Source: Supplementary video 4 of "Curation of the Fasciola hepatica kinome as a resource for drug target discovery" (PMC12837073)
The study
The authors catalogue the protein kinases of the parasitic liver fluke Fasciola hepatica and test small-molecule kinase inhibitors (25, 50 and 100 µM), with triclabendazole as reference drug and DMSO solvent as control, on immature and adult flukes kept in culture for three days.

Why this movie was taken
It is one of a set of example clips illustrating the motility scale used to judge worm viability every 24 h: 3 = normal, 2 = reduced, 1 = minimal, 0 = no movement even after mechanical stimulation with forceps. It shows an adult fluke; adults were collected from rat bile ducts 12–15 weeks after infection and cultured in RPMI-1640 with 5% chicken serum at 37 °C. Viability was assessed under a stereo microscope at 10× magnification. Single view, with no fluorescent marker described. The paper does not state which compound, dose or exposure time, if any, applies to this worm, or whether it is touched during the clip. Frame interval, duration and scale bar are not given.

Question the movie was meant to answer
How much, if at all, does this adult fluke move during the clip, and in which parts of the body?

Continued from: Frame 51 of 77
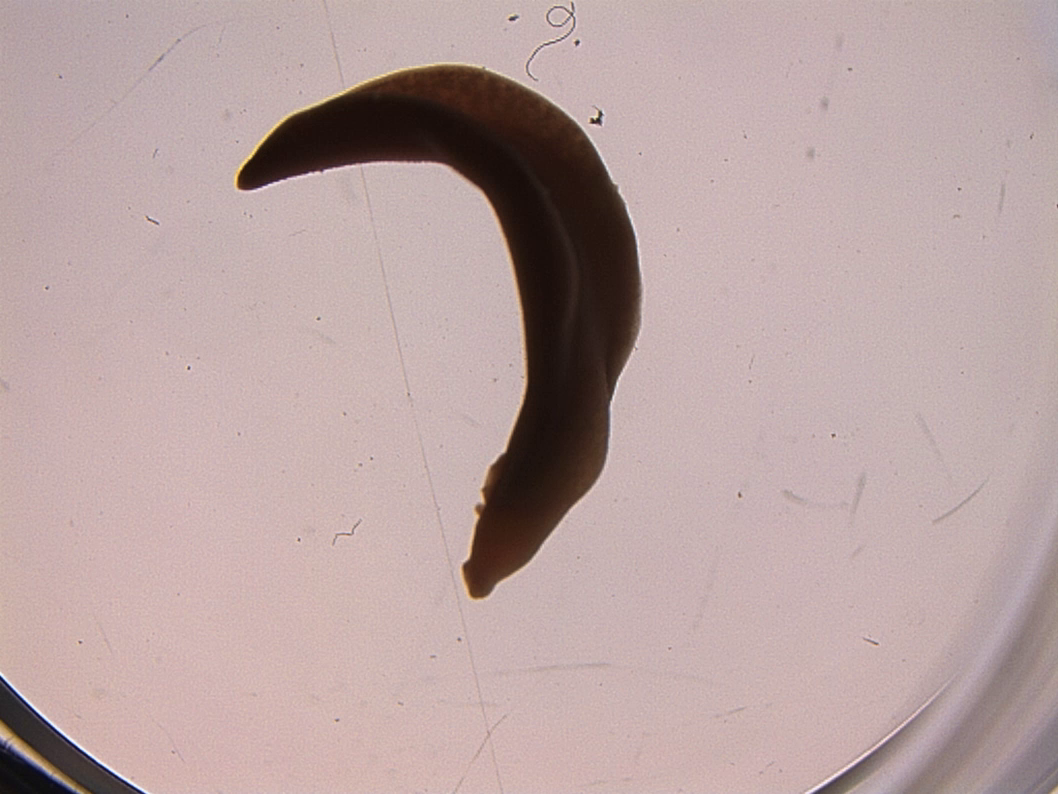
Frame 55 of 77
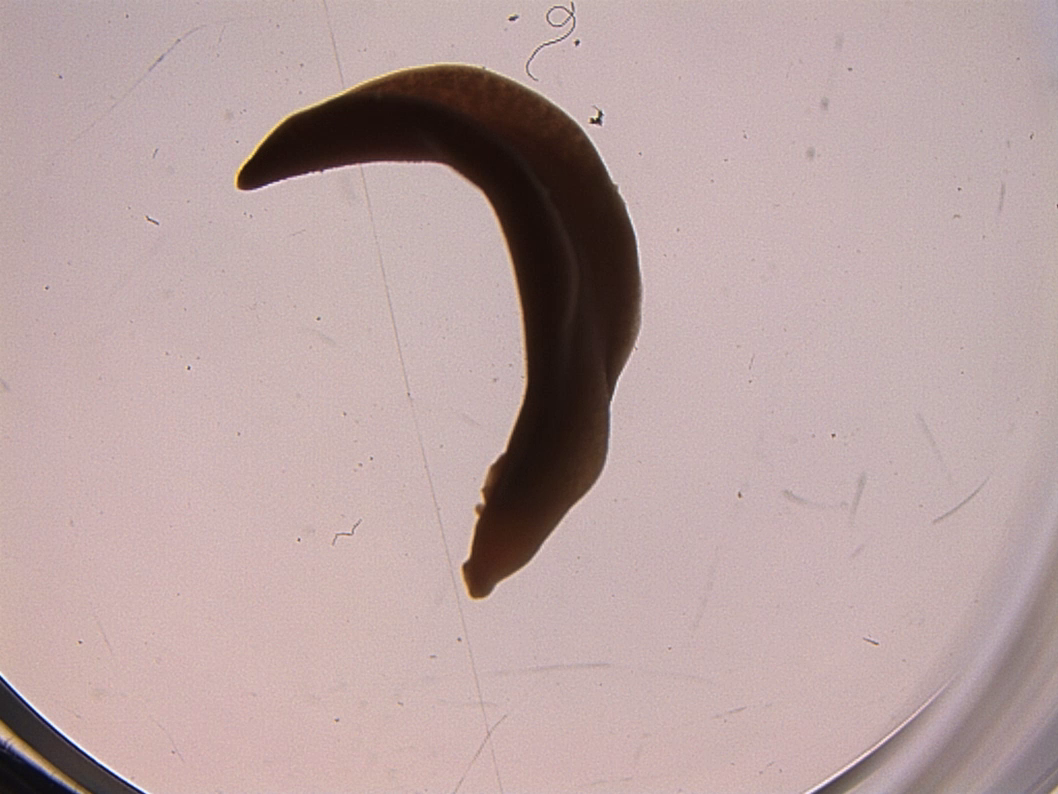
The fluke shows no movement from frame 51 to frame 55. The presumed head cone, the mid-body fold and the tail keep the same outline in every frame, so the body wall muscles have neither shortened, lengthened nor bent any region, even briefly. The small round bump continues its barely detectable slide toward the head tip, and loose particles keep drifting in the medium. Neither involves the body wall, so neither counts as motility.

About seventy per cent of the clip has now passed without visible spontaneous movement, which still fits minimal or absent motility. These few frames do not help separate steady tone in a living worm from paralysis, contracture or death. No forceps have touched the worm, so its ability to respond remains untested.

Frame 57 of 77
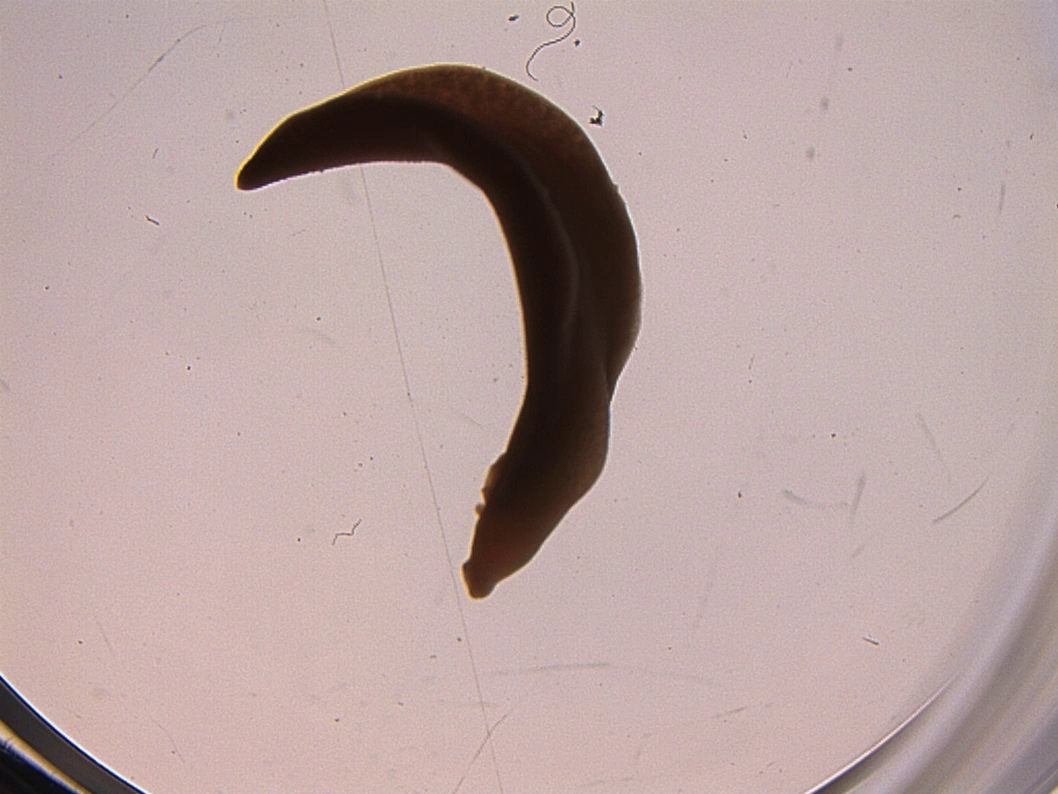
The fluke remains motionless from frame 55 to frame 57. The presumed head cone with its side bumps, the concave margin of the crescent and the tail tip all keep their positions, so the body wall muscles have produced no visible shortening, extension or bending. The slight brightness shift lies in the empty medium and says nothing about the worm's tissue.

Nearly three-quarters of the clip has now passed without visible spontaneous movement. That still fits minimal or absent motility, but two more frames scarcely strengthen the case. Whether steady living tone, paralysis, contracture or death lies behind the stillness remains open, because nothing has touched the worm to test its response.

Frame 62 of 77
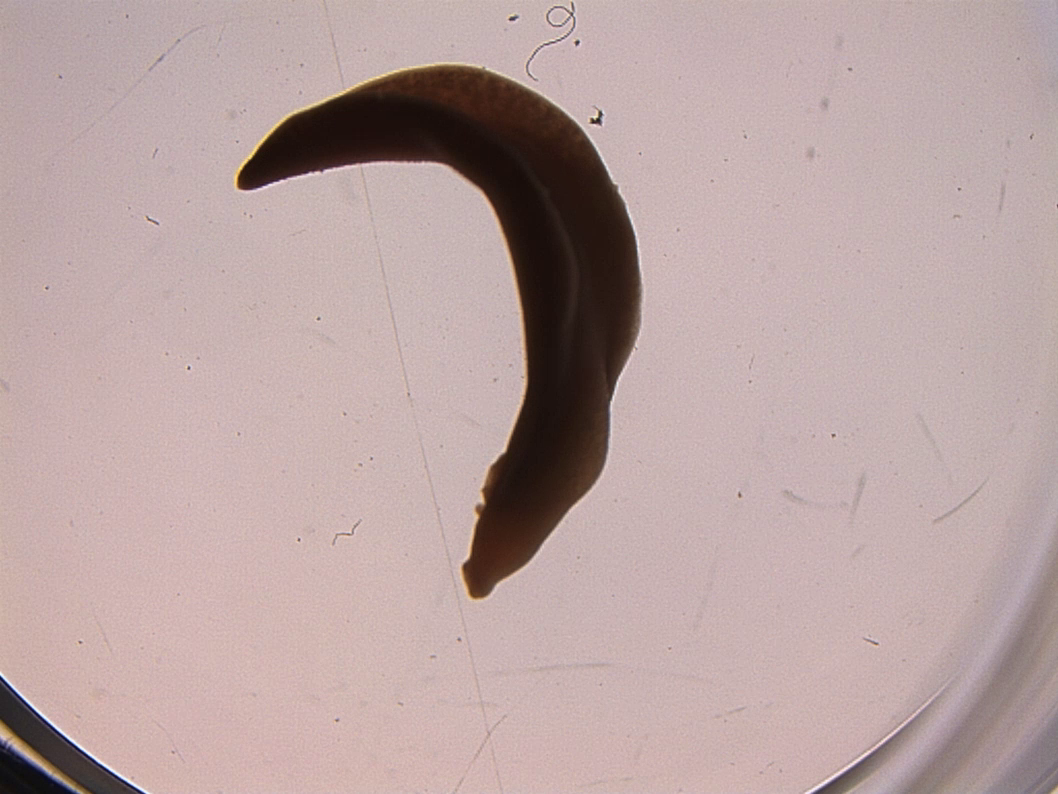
The fluke stays motionless from frame 57 to frame 62. The presumed head cone with its notched tip, the mid-body fold and the tail hold the same outline in every frame, so no contraction of the body wall muscles, however brief, shows in any region. A loose particle keeps drifting past the tail end at a slow, steady pace, so the medium still has a gentle current while the worm adds no jerk or reversal to it.

About four-fifths of the clip has now passed without visible spontaneous movement, which continues to fit minimal or absent motility. The interval adds nothing on the cause: steady living tone, paralysis, contracture and death would all look like this. No forceps have touched the worm, so the failed response needed for a score of 0 has still not been shown.

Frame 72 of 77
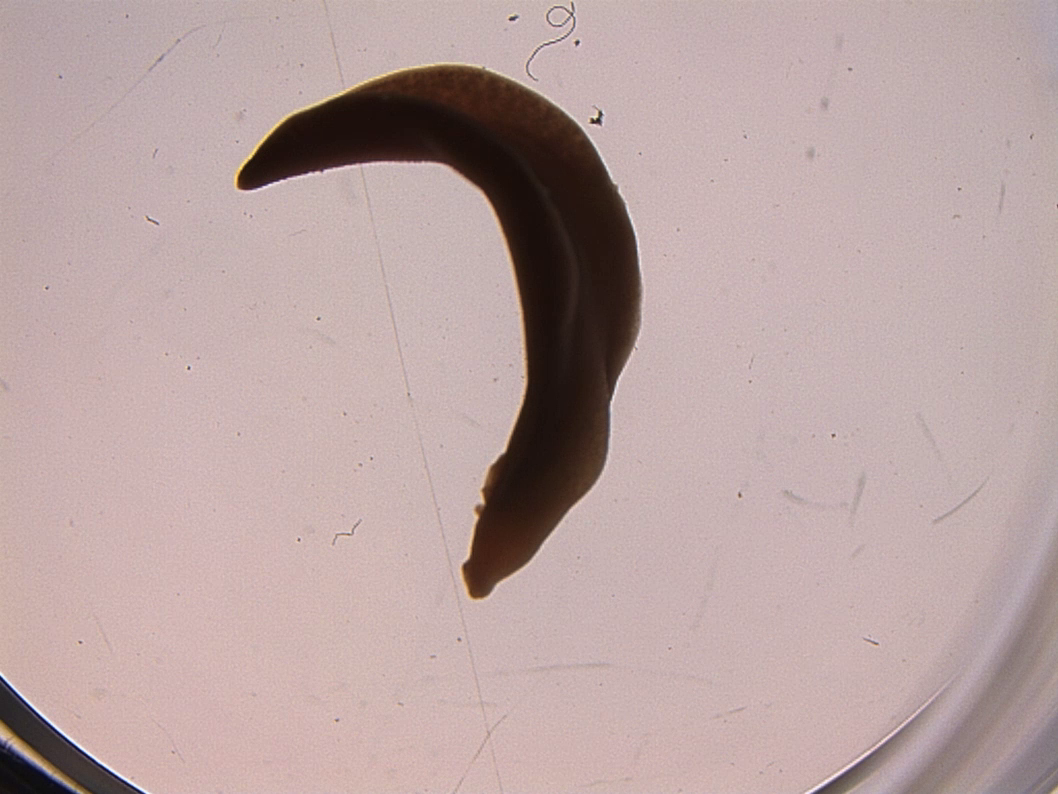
The fluke makes no muscular movement from frame 62 to frame 72. The notched tip of the presumed head cone, the mid-body fold and the tail hold the same outline throughout, so the body wall muscles have produced no visible twitch, extension or change of bend. The small round bump beside the head cone slides a little further toward the head tip, again by only a few per cent of its height. Its slow, one-way course suggests passive sagging and not a muscle that contracts and relaxes.

With more than nine-tenths of the clip gone, no region has shown spontaneous movement. On the authors' scale this stillness would fit a score of 0, or a score of 1 if the worm moves too rarely to be caught in a clip of unknown length. Forceps have not appeared, so a failed response has not been shown. The stillness also cannot say whether nerve drive, muscle contraction or the tissue's general viability has failed, or whether a living worm is simply holding steady tone.

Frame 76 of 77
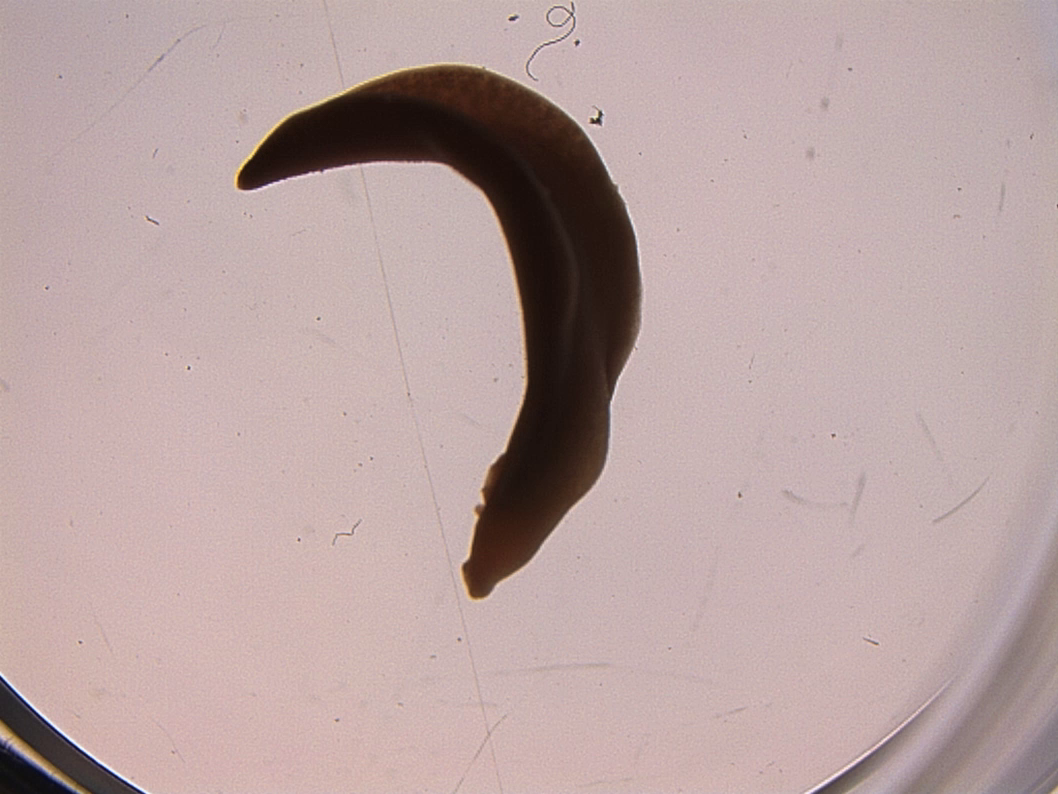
The fluke stays motionless from frame 72 to frame 76. The presumed head cone, the mid-body fold and the tail tip hold the same outline in every frame, so the body wall muscles have produced no visible twitch, extension or change of bend. Only the small round bump creeps on, by an amount too small and too smooth to suggest contraction.

With one frame left, the answer to the movie's question is that this adult has shown no muscular movement in any region, and its crescent has neither tightened nor relaxed. That fits the bottom of the authors' scale, most likely an example of score 0, although a rare mover scored 1 could look similar in a clip of unknown length. No forceps have appeared, so the failed response that defines 0 is not shown here. The held, rolled posture could reflect contracture, stiffened tissue, steady living tone or a limp body that settled folded, and the clip cannot choose among these or tie the stillness to any drug or kinase.

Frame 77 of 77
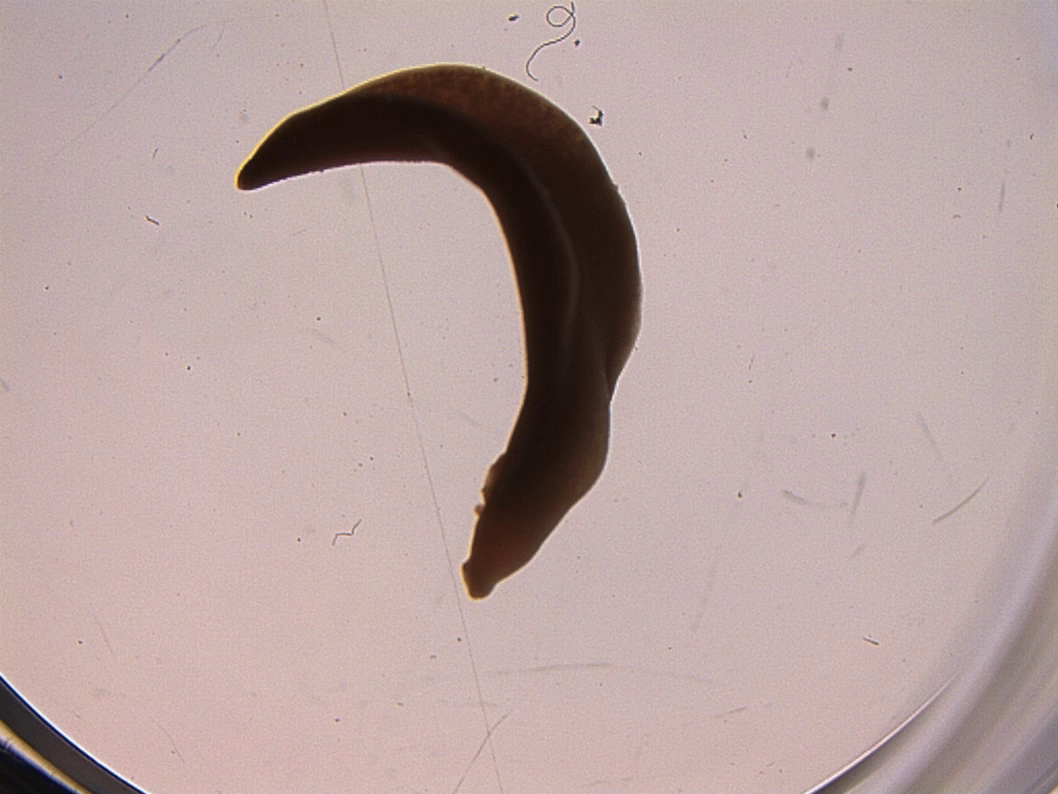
The fluke ends the clip as it began, with no movement between frames 76 and 77. The tail tip, concave margin, side bumps and presumed head cone all keep their positions, so the body wall muscles have produced no visible shortening, extension or bending.

Across the clip, this adult shows no muscular movement in any region. What remains is slow and one-way: the body just behind the head cone broadens by about 2%, and a small round bump there slides by about a fifth of its height. Creep this small also occurs in the authors' clip of dead immature flukes, so it is probably passive settling. Over a similar number of frames, their normal adult reshapes its whole body repeatedly, and their score 1 adult still shifts its head tip and margins several times more than this worm does. Because the authors' other three adult clips are labelled 3, 2 and 1, this one is almost certainly their example of score 0. The clip itself shows no forceps, so the failed response that the score requires is not shown here. Stillness alone does not prove death, and with treatment unstated it cannot be linked to inhibition of any kinase.

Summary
An adult liver fluke moves as a muscular hydrostat: circular, longitudinal and diagonal muscles beneath the tegument work against solid parenchyma, coordinated by cerebral ganglia and nerve cords. Circular contraction lengthens the body, longitudinal contraction shortens it, and uneven contraction bends it. Motility therefore reads the combined output of nerve, muscle and general tissue health.

In this worm that output was not visible. At frame 1 the fluke lay in a crescent with its flat body partly rolled, and it kept that posture through frames 22, 45, 57 and 77. The presumed head cone neither probed nor withdrew, the mid-body fold neither opened nor tightened, and the tail did not curl. The body behind the head cone broadened by about 2%, slowly and without reversal, which is probably passive settling because dead immature flukes in the authors' clip creep by a similar amount. Loose particles drifted past the still worm on a gentle current. No real times can be given because the frame interval is unknown. A held shape could mean steady living tone, contracture, passive stiffness or a limp body resting in a fold, and the movie cannot tell these apart.

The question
The movie answers the movement question clearly at this magnification: the adult fluke shows no muscular movement from frame 1 to frame 77, in the presumed head cone, mid-body, margins or tail, and no brief twitch occurs between those frames. The authors' other adult clips, with similar frame numbers, show what was missing. The normal adult reshapes its whole body repeatedly, the score 2 adult shifts its whole outline, and the score 1 adult still moves its head tip and margins several times more than this worm. Movement inside the opaque body, such as in the gut, could be missed.

This is almost certainly the authors' score 0 adult, since their other three adult clips are labelled 3, 2 and 1. That is an inference from the set: no forceps appear here, so the failed response that defines 0 is not shown, and the clip does not by itself prove death or point to any drug or kinase.

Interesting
First, the body stays partly rolled lengthwise, with a thick dark band beside a thinner margin. This could mean sustained contraction, stiffened tissue or passive folding. The rolling is fairly certain, its cause is not: in the authors' clip of dead immatures one fluke lies flat and the other curved and folded. Unrolling the worm gently, measuring its stiffness and applying a muscle relaxant would help separate these.

Second, small bumps sit on one side beside the presumed head cone, and the smallest, round one slides slowly toward the head tip by about a fifth of its height, mostly in the second half of the clip. It looks too small to be the whole ventral sucker, so it could be a protruding cirrus, attached debris or a tegument bleb. Blebs form on some adult flukes treated with the kinase inhibitor imatinib (PMC7779637), but this worm's treatment is unknown. Confidence in any identity is low. Scanning electron microscopy beside DMSO controls would test it.

Third, the thinner outer margin looks mottled while the presumed head cone is more even. Vitelline follicles, which supply yolk and eggshell material and fill broad zones along both sides of adult flukes (PMC4584266), probably cause this. Confidence is moderate. Carmine or Fast Blue staining would show whether they persist, and egg counts whether a motionless worm still reproduces.

